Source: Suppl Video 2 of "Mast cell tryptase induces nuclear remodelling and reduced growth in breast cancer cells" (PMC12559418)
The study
The authors add human mast cell tryptase, a protease stored in mast cell secretory granules, to cultured breast cancer cells and test what it does to them.

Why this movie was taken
It is one of two time-lapse movies made to look at the interaction between tryptase and tumour cells. The cells are Hs578T, a human triple-negative breast cancer line, seeded in a 24-well plate and left about 2 h to attach. Recombinant human tryptase labelled with Alexa Fluor 488 (green) was added at 50 nM; untreated cells were also filmed. The caption does not say which condition this file shows; the green signal suggests labelled tryptase, but this is not confirmed. Single panel: transmitted light in grey, Alexa-488 channel in green, no nuclear or membrane marker. The methods give 1 h incubation, then one image every 2 min for 30 min, but the file has 103 frames, so its real timing is uncertain. No clock or scale bar is visible.

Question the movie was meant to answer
Does labelled tryptase associate with the cells, and if so, where and how does this vary over time?

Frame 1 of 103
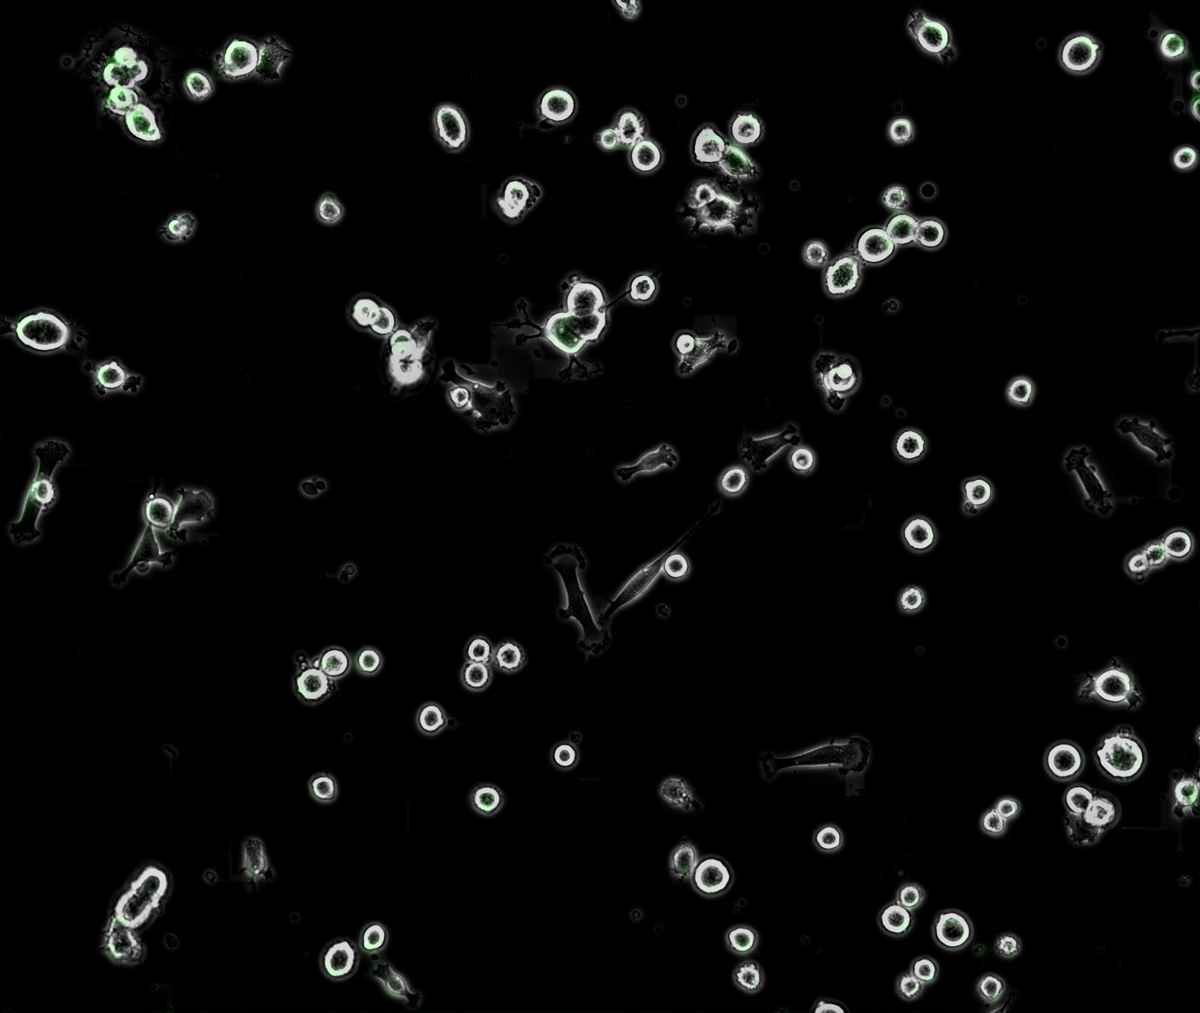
Hs578T cells, a mesenchymal-like triple-negative breast cancer line, are partway through attaching to the plastic. Spreading normally depends on integrins gripping adsorbed matrix proteins while actin pushes the edge outward. Most cells here are still rounded and phase-bright, singly or in small clumps, while a minority have flattened into thin, elongated bodies with broad ruffled ends, or hold on by branched protrusions. This mix fits recent seeding, although some round cells could be dividing, poorly adherent or dying; a few small, rough-edged ones look unhealthy.

Mast cell tryptase is a trypsin-like protease, active as a tetramer stabilised by heparin, and in other systems it cleaves matrix proteins and the receptor PAR2. The experiment asks whether the labelled enzyme binds these cells, enters them, or does neither.

If this is the treated condition, tryptase is already associated unevenly with cells: the Alexa 488 signal is faint on many rounded cells, stronger in a few members of clumps, and runs along one elongated cell, while most flattened cells show little. Thicker cells also gather more autofluorescence and out-of-focus light, so the difference need not mean preferential binding. Without membrane or nuclear markers, surface-bound and internalised enzyme cannot yet be separated.

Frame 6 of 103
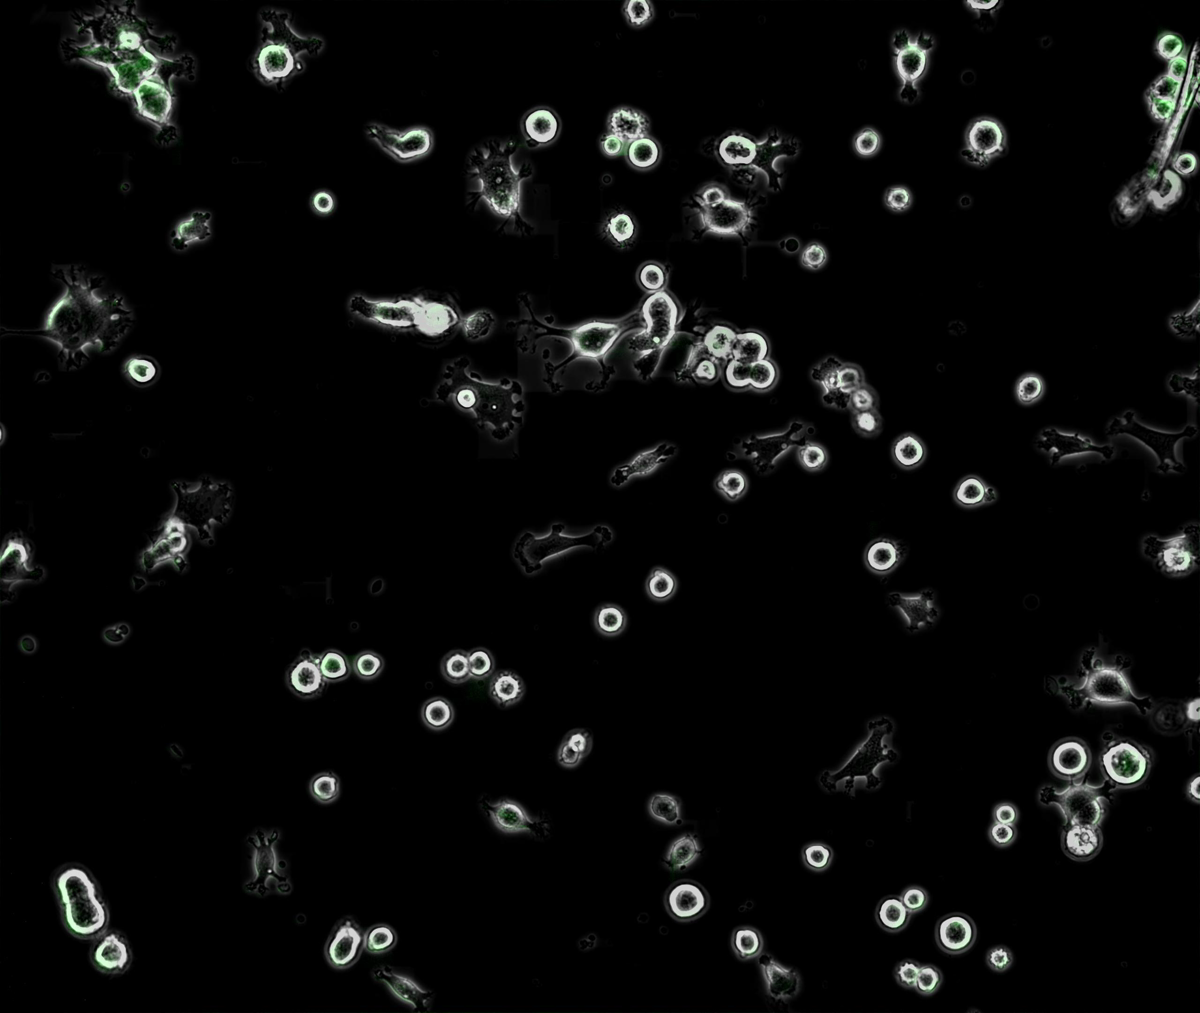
Hs578T cells are gaining footholds, and attachment proves reversible. Several rounded cells flatten and push out branched protrusions, including one at the left that spreads into a broad fan and one upper-centre cell that spreads over successive frames; actin-driven protrusion and new integrin adhesions are the probable basis. The central clump stretches apart as its members spread. A neighbouring clump of round cells shifts bodily toward it, too weakly anchored to resist drift or pulling.

Other cells retract. The long central spindle rounds up within about three frames, through adhesion loss or entry into division, while its bipolar neighbour draws in and re-extends along a new axis. So roundness here is partly a transient state. These large changes suggest frames more than 2 min apart.

If tryptase is present, its signal grows most clearly in the upper-left clump as those cells spread, which thickness alone would not easily explain. Elsewhere it is weak and varies from cell to cell, although signal summed over the field is already about a third higher than at frame 1. Surface binding versus uptake remains unresolved.

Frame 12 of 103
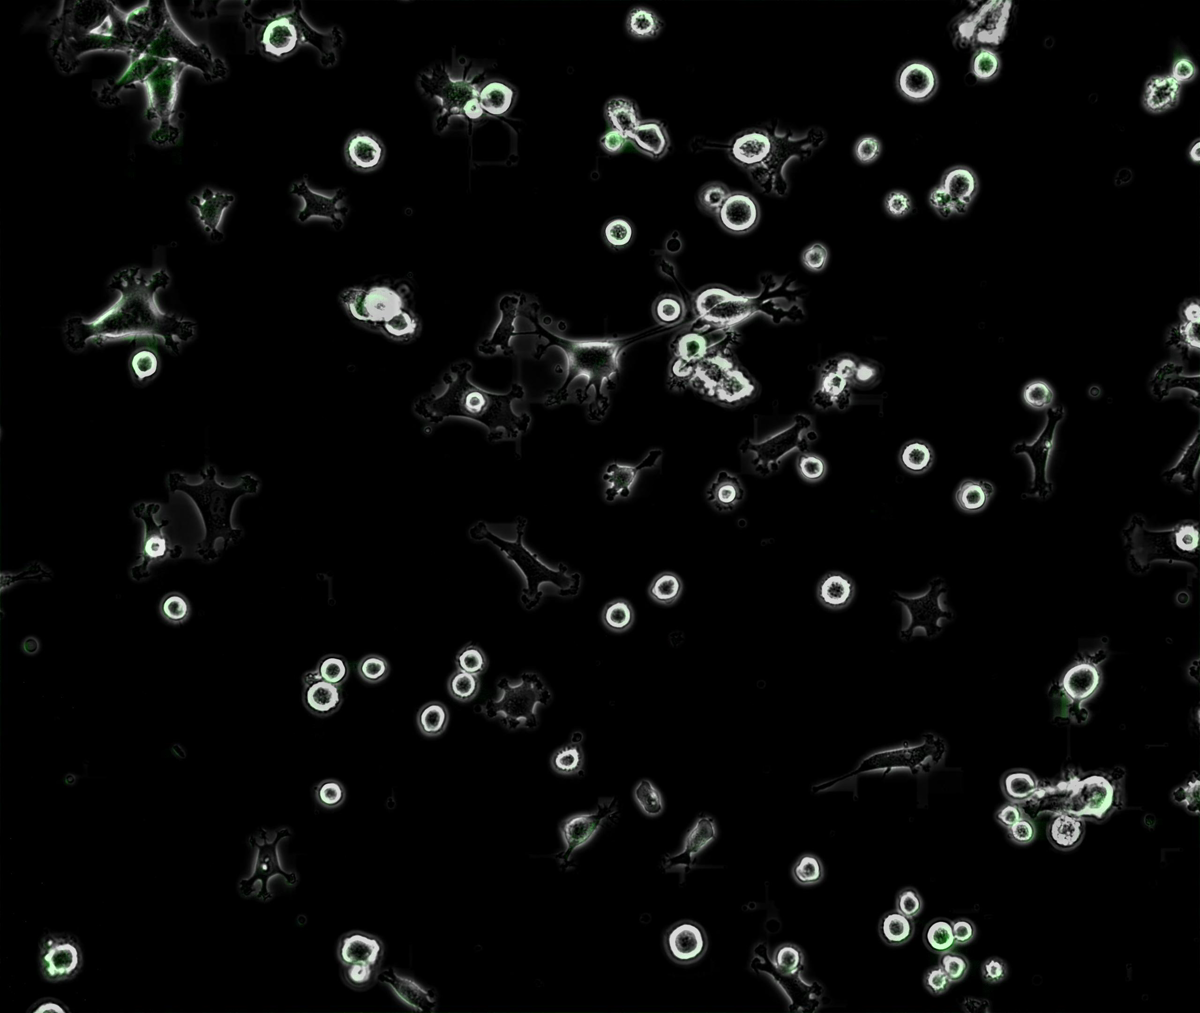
Spreading cells are now acquiring shape and tension. The fan-shaped cell at the left becomes a triangle with inward-curved edges, probably because actomyosin pulls between a few anchored corners. Another cell flattens radially within about two frames, while the central stellate cell extends more arms and stays joined to its neighbour by a thin strand, perhaps a retraction fibre.

Remodelling still runs both ways. The flat spindle below the clump contracts by frame 8, then re-extends along another axis. A ruffled cell above the clump rounds up over the same period and stays round, consistent with mitotic entry or lost adhesion; no division is seen. The round clump joins the central cells and turns rough-edged by frame 12: blebbing, early spreading or injury are all possible.

If labelled tryptase is present, its signal persists in the upper-left cells as they thin, strengthening the case against thickness alone, though autofluorescence remains possible. Several equally flat cells still show almost none. Even so, signal summed over the field is now about half again its starting level, and about a quarter higher per unit of cell area, so a gradual overall rise has begun.

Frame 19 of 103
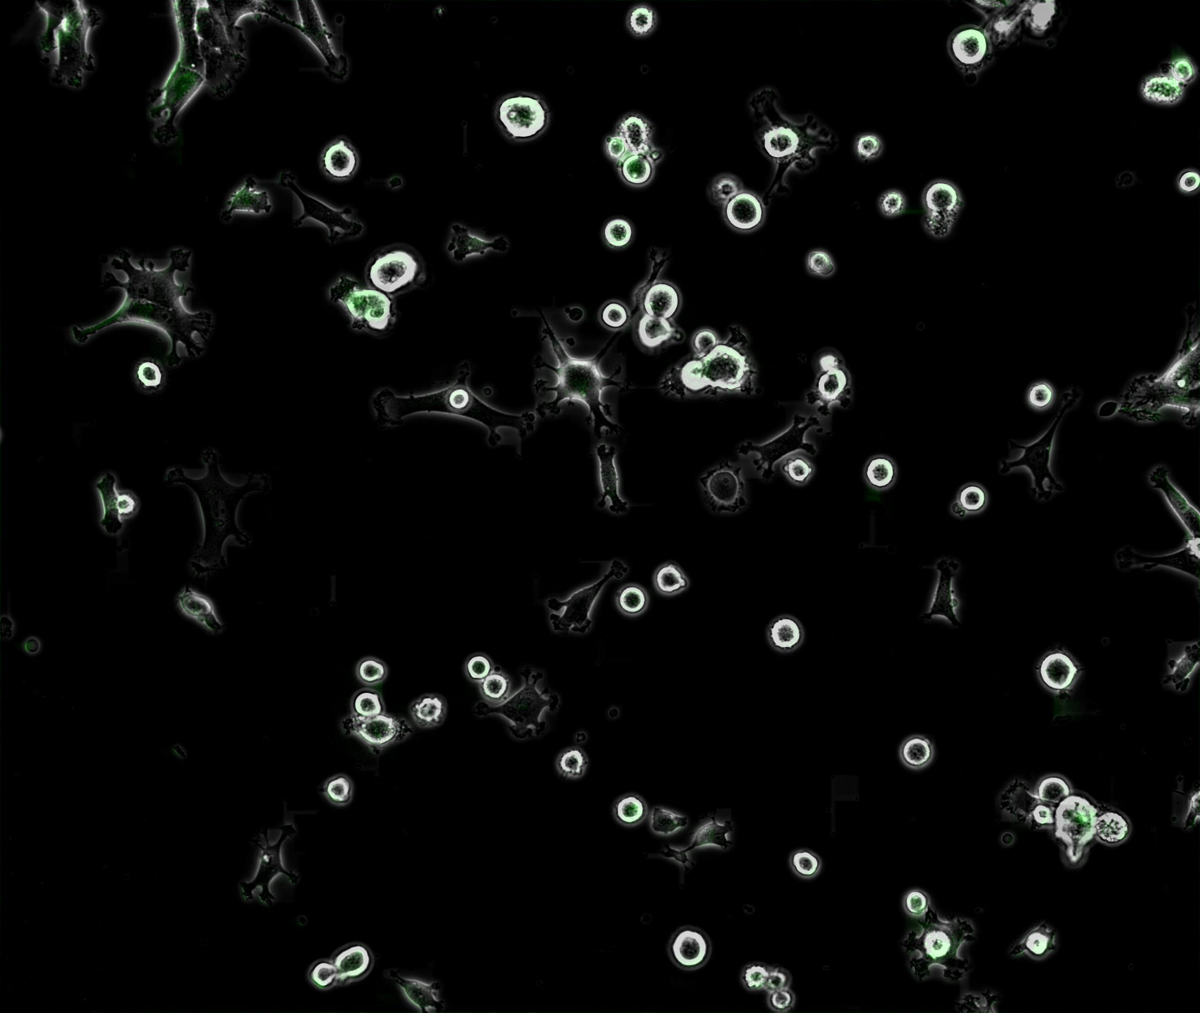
Contractile and protrusive forces are now pulling cells apart. The small partner beside the central stellate cell crawls away while a process between them stretches thin; by frame 19 it has separated and the process has shortened, which suggests a snapped adhesive tether, though late cytokinesis could leave a similar bridge. To the right, the elongated neighbour loses its branched front and gives way to two touching round bodies by frame 17. Division is possible, but no rounded mitotic stage precedes it, and two overlapping cells separating would look the same.

Spreading remains reversible: one round cell below flattens radially, briefly contracts, then flattens again, while the long-tailed spindle at lower right withdraws its tail and is round by frame 17.

If tryptase is present, its signal strengthens in one member of the mid-left clump as that cell loosens and spreads, and persists patchily in the separating upper-left cells. Many flat cells are still dim, but the typical cell is now about twice as bright as at frame 1, and nearly dark cells have fallen from about half to a fifth. Association looks uneven but increasingly general, with autofluorescence and injury still unexcluded.

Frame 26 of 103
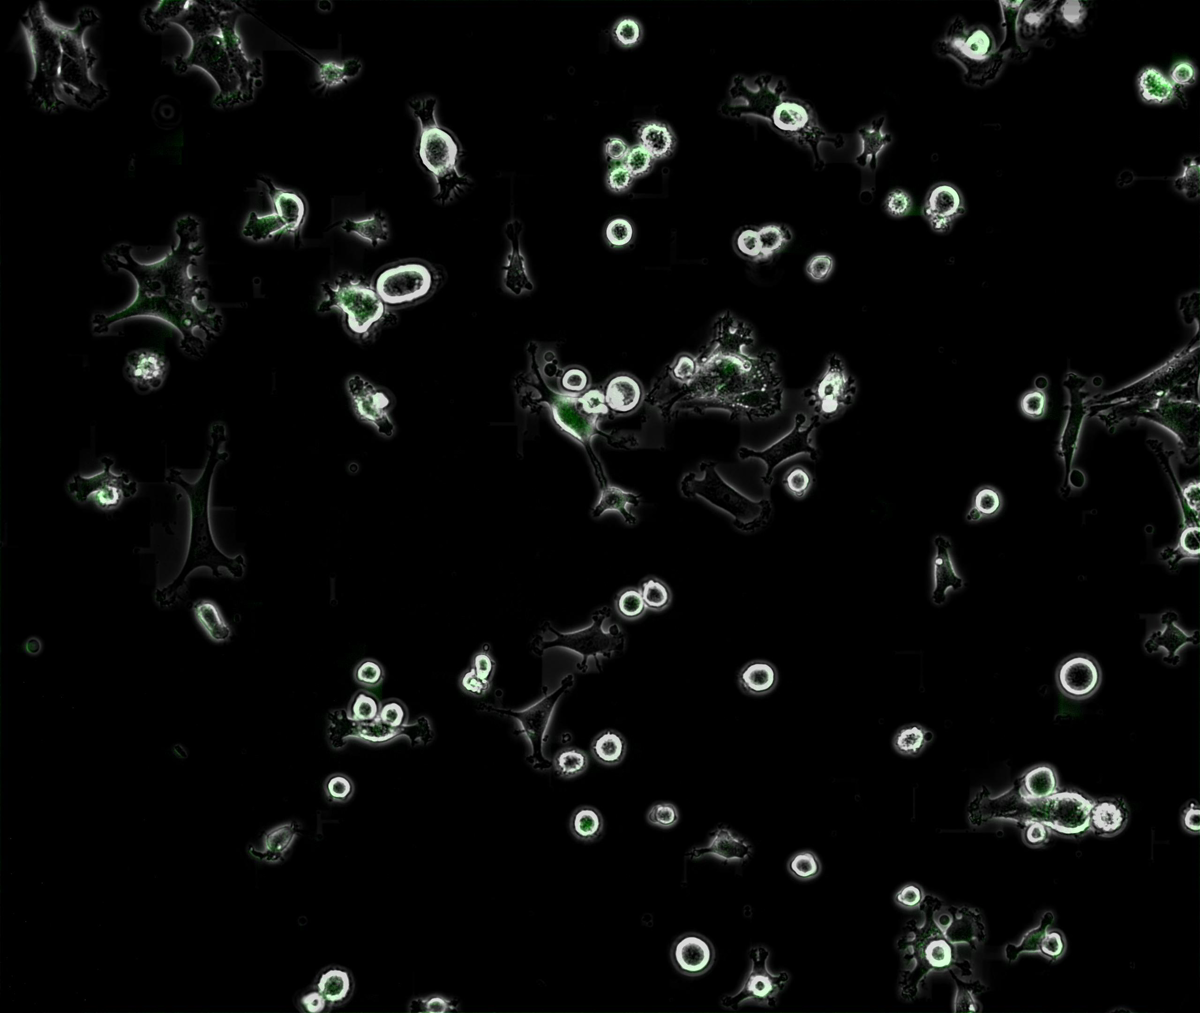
Tension built during spreading is now being released. The long bipolar cell beside the central stellate cell stretches thinner until frame 24, then by frame 25 has collapsed into a compact body near its far end. Loss of adhesion at the central end, with actomyosin recoil, would explain this speed. The stellate cell meanwhile narrows, linked by a taut process to a small branched end below.

Other cells polarise: the radially flattened cell becomes an elongated strip, and a large round cell above extends opposed protrusions. The right-hand clump flattens into a broad lamella. One of the two touching round bodies turns ragged at frame 24 and ends small and compact, suggesting blebbing injury, though contraction is possible. A small round cell below the multi-armed left-hand cell turns knobbly by frame 23 and is ringed by clear, thin-walled blebs by frame 24, the first probable membrane failure. A rounded mid-left cell lengthens into a smooth oval, perhaps anaphase; no furrow is visible.

If tryptase is present, signal rises in the stellate cell as its body contracts, so thickening may contribute. Few cells are now nearly dark, however, so more than local contraction is at work; uptake remains unproven.

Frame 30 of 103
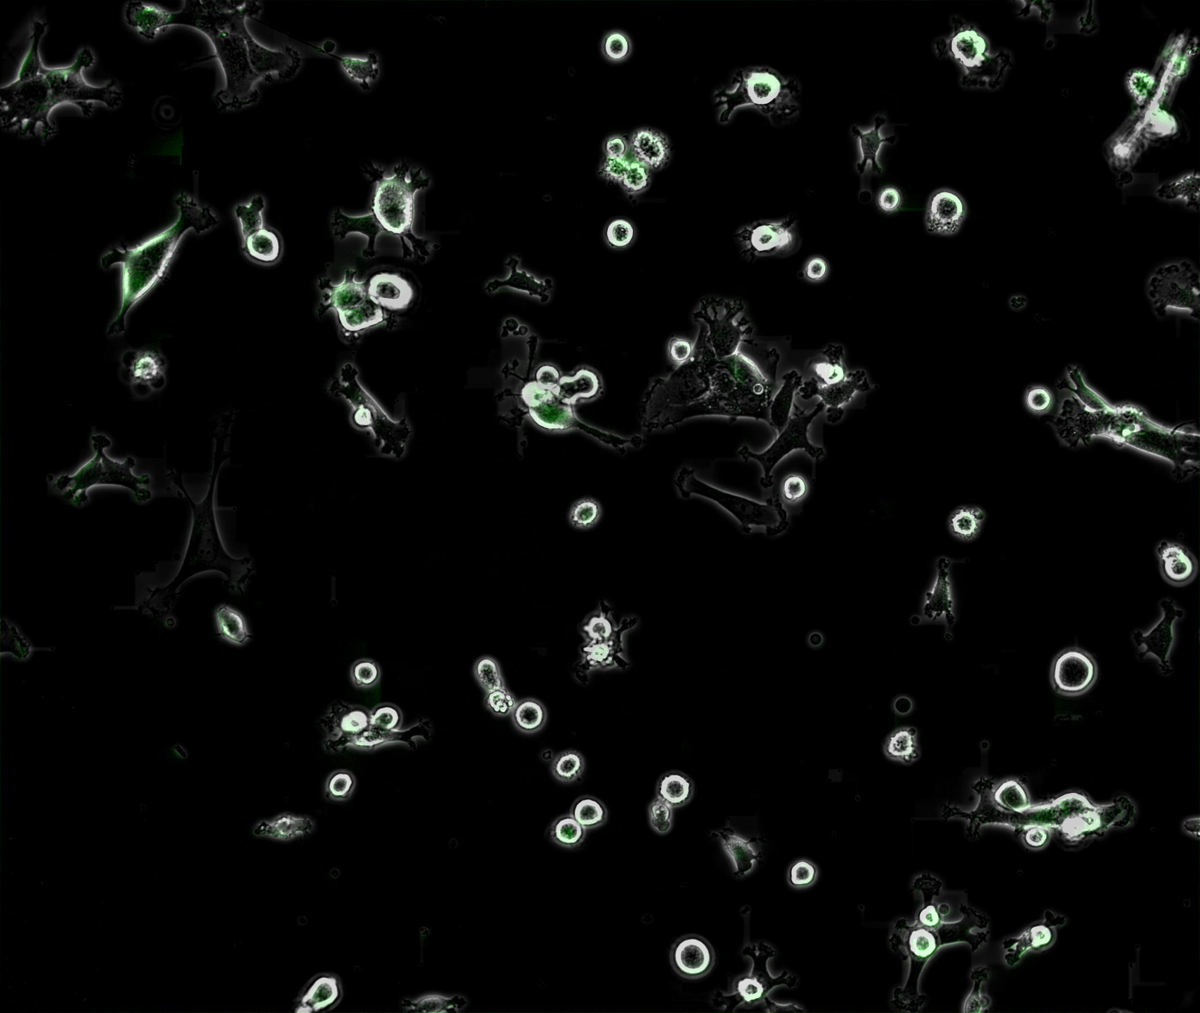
Contractility is now reshaping whole cells. The taut process of the central stellate cell breaks by frame 27; its small branched end survives as a separate body and rounds up. That end arrived as a free spindle around frame 14, so it was a neighbouring cell that had been tethered, not a torn-off fragment. The stellate cell draws in that process and extends a new one in a different direction. Above it, a small spindle contracts at frame 27 and re-extends on a nearly perpendicular axis by frame 30. This suggests repeated adhesion loss and repolarisation rather than death.

The large round cell beside the stellate cell becomes dumbbell-shaped at frame 30, possibly a cytokinetic furrow, though a large bleb could look similar. The mid-left oval, which I read as perhaps anaphase, shortens without a furrow, so that idea weakens.

The multi-armed upper-left cell narrows abruptly at frame 29 and its Alexa 488 signal brightens with it. Its area shrinks by only about a tenth while its summed signal roughly doubles, so simple concentration does not fully account for the gain. Thin, faint signal may fall below what the display shows, so new binding is not proven either.

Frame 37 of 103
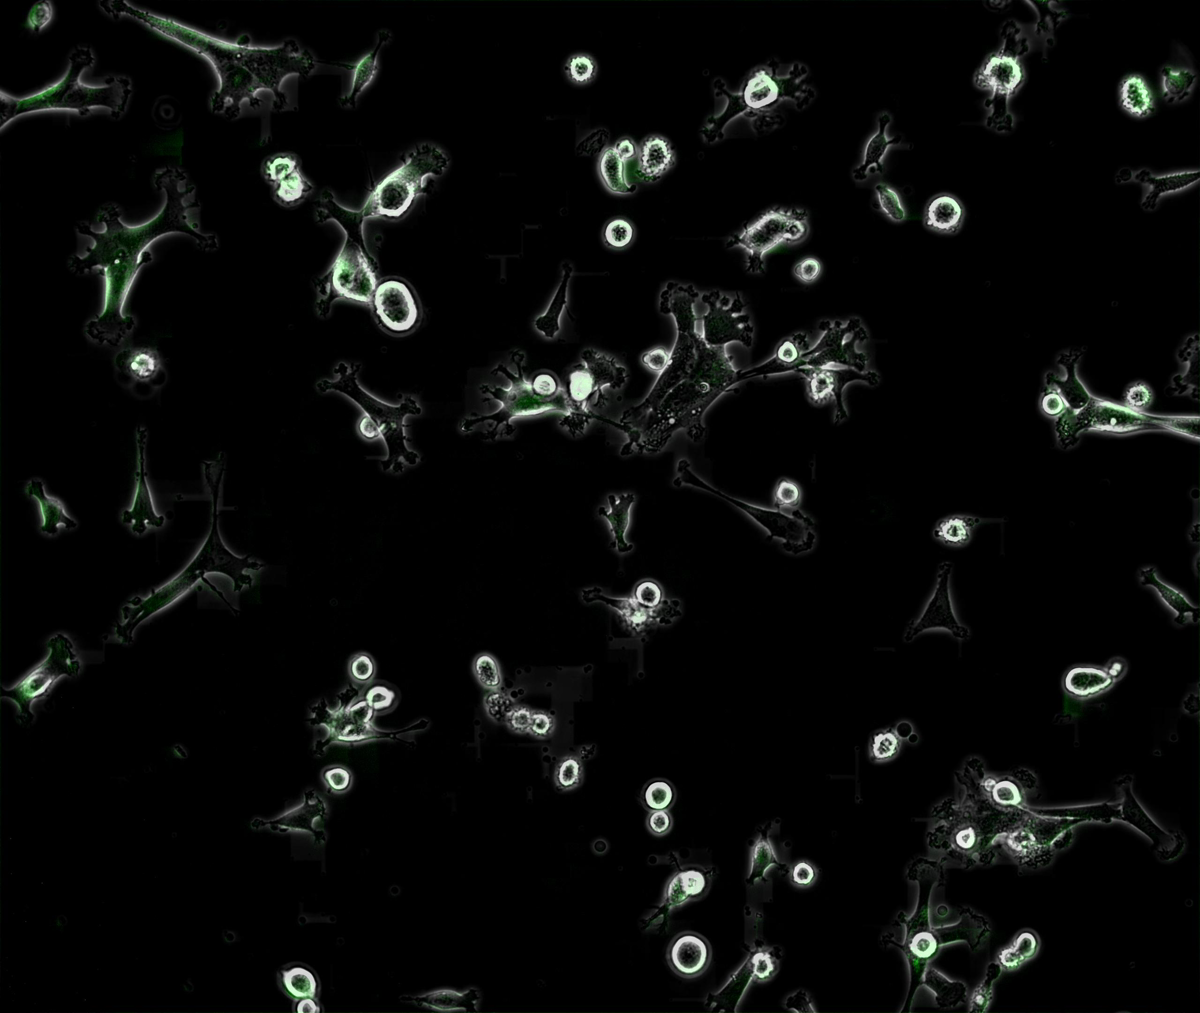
Hs578T cells keep cycling between rounding and spreading, and one candidate division appears. A round cell above the mid-left clump, which has been touching a small flat cell, shows a band across its middle in frames 32–35 that resembles a metaphase plate. By frame 37 two similar knobbly bodies lie there. Each is about three-quarters of the round cell's diameter, so together they roughly match its volume, as cytokinesis predicts. The flat companion has vanished, however, and its edge could have made the band, so division stays unproven. The dumbbell beside the stellate cell resolves by frame 33 into separate bodies, and one spreads; overlapping neighbours still prevent calling it division.

The small rounded neighbour released below the stellate cell re-flattens and grows arms. At far left, a multi-armed body separates into two cells by frame 35. The central sheet opens into a concave, taut-looking edge, probably from actomyosin pulling between remaining adhesions.

The upper-left cell has re-spread beyond its earlier area yet keeps over twice the signal it had before contracting, so it seems to have gained label. Field-wide signal has risen well over twofold, and a compact bright spot appears from about frame 32 in a lower-right star-shaped cell. Uptake is possible but unproven.

